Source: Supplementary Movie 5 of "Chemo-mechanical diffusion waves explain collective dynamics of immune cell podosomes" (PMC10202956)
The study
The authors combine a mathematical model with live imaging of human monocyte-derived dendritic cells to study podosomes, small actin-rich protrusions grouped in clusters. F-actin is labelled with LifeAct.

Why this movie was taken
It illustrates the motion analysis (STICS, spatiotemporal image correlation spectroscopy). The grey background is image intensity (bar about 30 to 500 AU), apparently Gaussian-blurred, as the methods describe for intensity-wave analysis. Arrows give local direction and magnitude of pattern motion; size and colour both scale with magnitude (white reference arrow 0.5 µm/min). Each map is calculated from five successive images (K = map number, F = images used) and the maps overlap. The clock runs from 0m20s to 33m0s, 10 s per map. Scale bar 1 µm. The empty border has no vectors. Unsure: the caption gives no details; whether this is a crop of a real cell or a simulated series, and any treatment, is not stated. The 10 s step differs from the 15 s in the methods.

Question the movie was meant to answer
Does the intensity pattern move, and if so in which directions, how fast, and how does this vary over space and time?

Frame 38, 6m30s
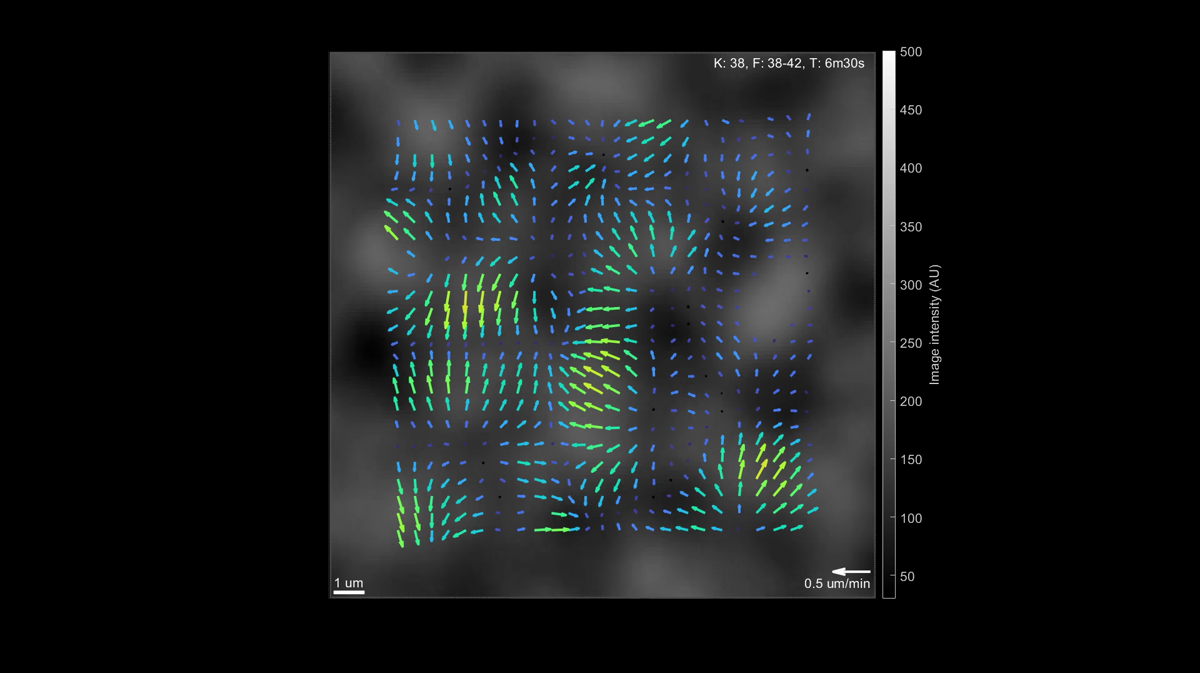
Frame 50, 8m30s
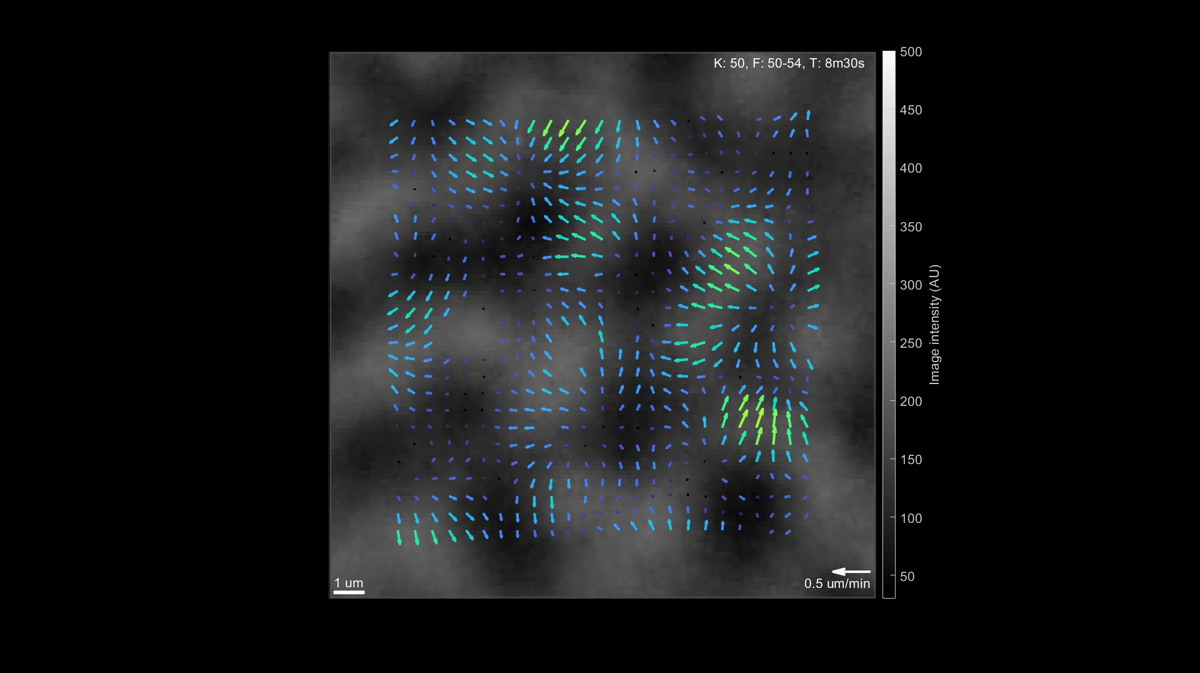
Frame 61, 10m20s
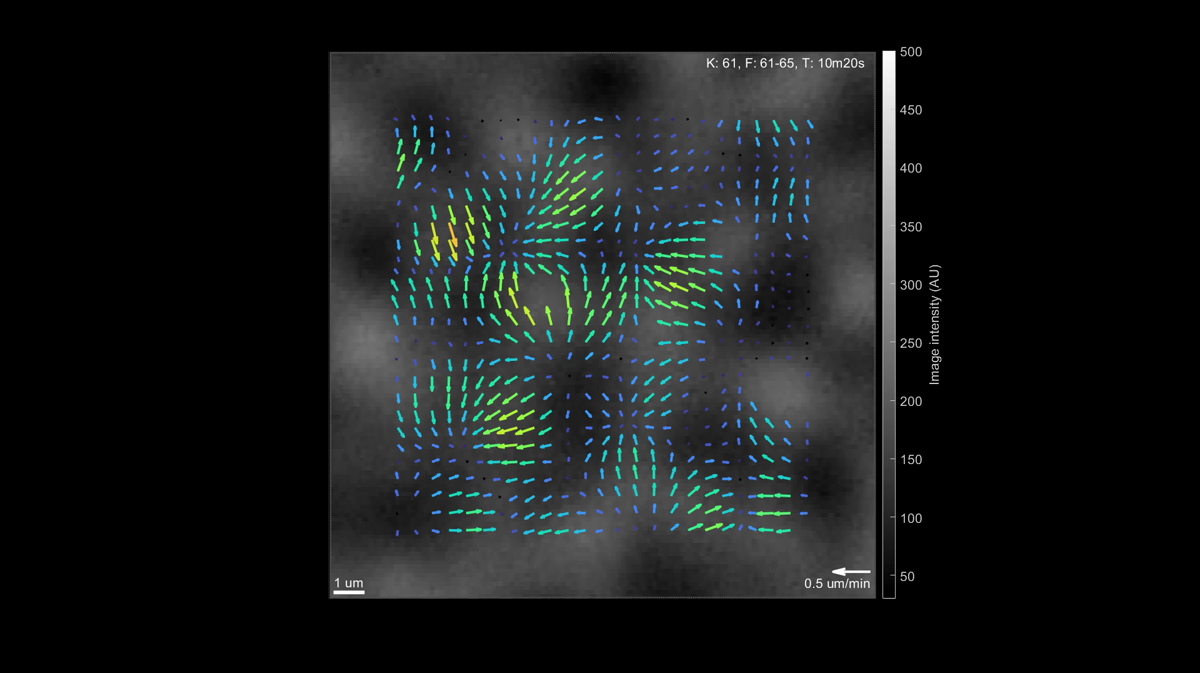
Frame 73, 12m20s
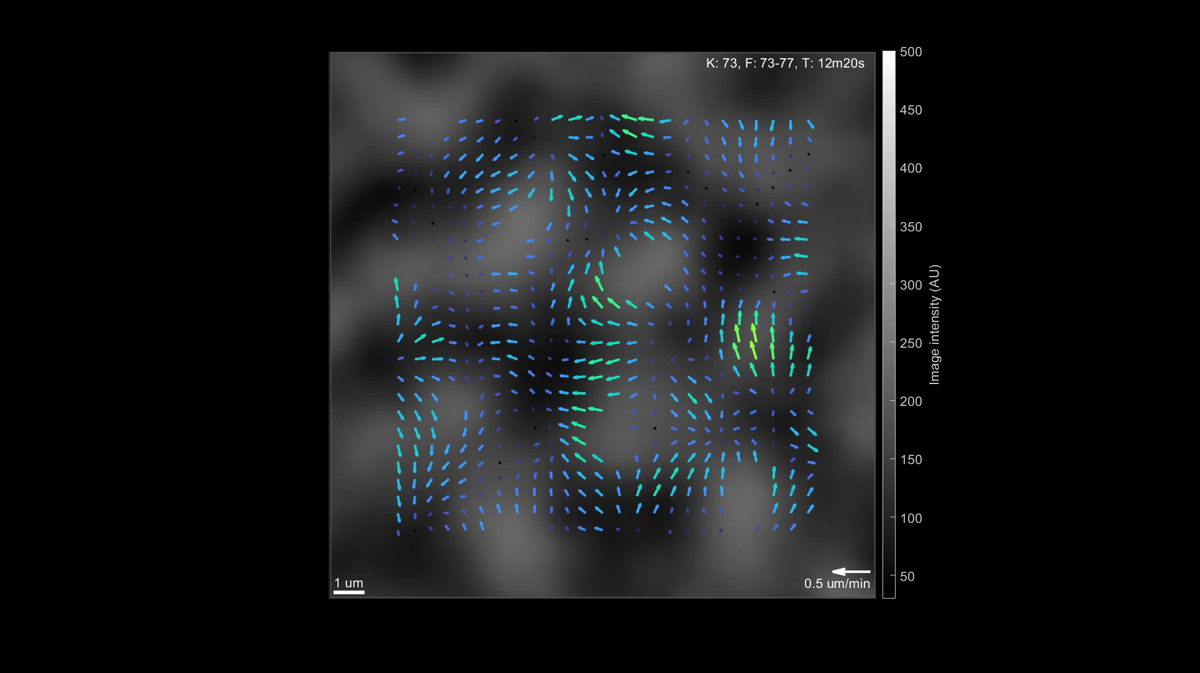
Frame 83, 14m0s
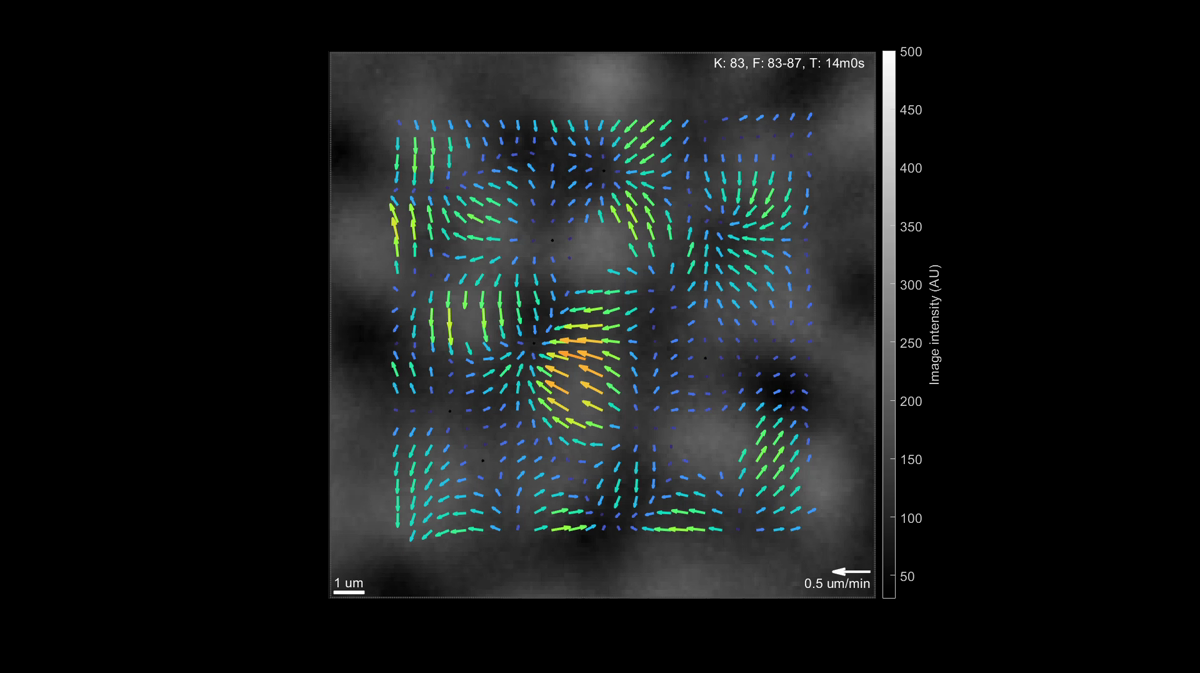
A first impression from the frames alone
A one-way leftward relay recurs each cycle instead of reversing on the half cycle. Frames: strong leftward motion occupies the centre lane at about 5m50s-6m50s, 13m20s-14m20s and 21m40s-21m50s. It occupies the next station to the left at about 19m0s, 26m20s and 33m0s, roughly half a cycle out of step with the centre lane, and motion at the left edge is leftward at 30m10s. I see no equally strong rightward return in these lanes when the mosaic is inverted. Established: a pure standing oscillation hands brightness back and forth, so arrows should reverse. Inference: the notes' 'no shared heading' holds for single maps but hides a persistent local travelling component, advancing roughly 2.5-3 µm per half cycle (about 0.7 µm/min). A random-start model has no obvious reason to choose one direction, so boundaries, an accidental phase gradient or nonlinear wave selection may be acting.

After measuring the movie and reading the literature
Simulated podosome waves drift left, probably by chance
In one computer-simulated podosome cluster the pattern travels mainly leftward in most of the view, including the reported strip in three of four cycles, but about a quarter of comparable random patterns drift as strongly in some direction.

First, the limits. Everything comes from one simulated run, the authors' exact STICS was not reproduced, and the deciding test (other random seeds) cannot be run; the one independent movie leaned weakly right, with a doubtful period.

The caption says this is a simulated cluster, and the background matches a crop of Movie 3 at r = 0.991.

Seen: the centre lane bursts leftward once per 7.4 min cycle and is one-way in 3 of 4 cycles; in the fourth the return nearly balances it (1.38 against 1.11). Intensity alone gives the same, then turns rightward in the last 45 frames. A lower-left station about 2.3 um away fires half a cycle later, leftward in 3 of 4 cycles. The station 2.5-3 um left, as reported, is leftward in only 1 of 4, and the left edge reverses every half cycle. So a relay exists, but not everywhere claimed.

The last check widened the result. The lanes are not special: 33 of 49 overlapping patches are leftward by 2:1 in at least three cycles and 3 are rightward. The first reader was right that a persistent heading is hidden in single maps.

Is it surprising? Probably not. A random complex field has phase gradients, hence local travel, almost everywhere; this one is far from standing (index 0.05-0.17). In surrogate fields with the same spectrum, 20 of 87 show a net STICS bias of at least 0.53 in some direction; the real crop shows 0.53-0.60. Flux in the crop gives P = 0.08-0.37. The view is only a few wavelengths wide, so one heading can dominate by chance.

The half-cycle argument is also wrong: inverting contrast leaves mean-subtracted STICS unchanged (1.00). Mirroring and time reversal flip the bias, so the estimator does not create it, although a single lane in the shuffled movie still read +0.66.

Against chance: the full-disk share grows from -0.13 to -0.25 (last P = 0.05), and strongly directional patches go 17 left to 3 right. Against a frozen start: the two halves' flux maps correlate at 0.07. The cause, random starting forces, is therefore inferred.

The paper says peaks travel and shows tilted bands; Supplementary Figs 4 and 9 show random waves and this analysis without a heading. What remains new is the measured drift of this one run.

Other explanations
1. Nonlinear or boundary-driven selection of a heading (about 17%). For: growing full-disk leftward share, last window P = 0.05; 17 left against 3 right patches. Against: radial share about 0 (-0.04 to -0.01), so no inward or outward source; several windows tested; the centre lane itself turns rightward at the end (+0.36). Untested: other seeds, longer runs.

2. Directional bias of STICS (about 3%). Against: mirroring (-0.53 to +0.50) and time reversal (+0.54) flip the sign, shuffling leaves -0.07; an arrow-free flux measure agrees; the radial control gives x share 0.00 and outward 1.00. For: in the shuffled movie one lane still read +0.66 in the mean-subtracted form, so a single lane is unreliable; STICS enlarges the bias compared with flux (0.53 against 0.28-0.36).

3. Pure standing hand-over (about 1%). Against: standing index and tilted kymograph bands; left of the lane a checkerboard remains.

4. Selection of strong frames by the first reader (a few per cent as sole cause; contributes). The reported left station fails in 3 of 4 cycles, yet the wider bias is real.

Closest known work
PMC10202956 (opened), nearest: the same run and the statement that peaks travel; lacks any cycle-averaged heading, reversal test or chance comparison. PMC5062568 (opened in passages): twSTICS in real dendritic-cell clusters shows directional flows that differ by region and change over time, and outward waves on reassembly; same kind of local direction, but in cells. PMC11987581 (opened in passages): spatial filtering plus STICS to separate contiguous from relay-like flows in podosomes; same method, no heading test in passages read. PMC3882759 (search opening only): oscillatory instability leading to travelling waves. What is left as new: only the measured net heading of this one run.

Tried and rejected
My own first reading that only a local strip is biased: rejected by the 33 of 49 patches in a check. A permanently frozen phase map: rejected (0.07 between halves). Radial or boundary source: radial share about 0. Identifying the authors' STICS: raw-intensity form matches arrow direction best (r 0.71-0.79 padded) but its speeds are about ten times too small; mean-subtracted form has the right size but r 0.21-0.32. So surrogate tests use flux and my STICS, not the printed arrows' exact algorithm. Movie 2 as a clean second seed: doubtful period of 84 frames, pair-flux correlation between halves 0.27. Mirror and inversion controls in a check did not print; redone in a check.

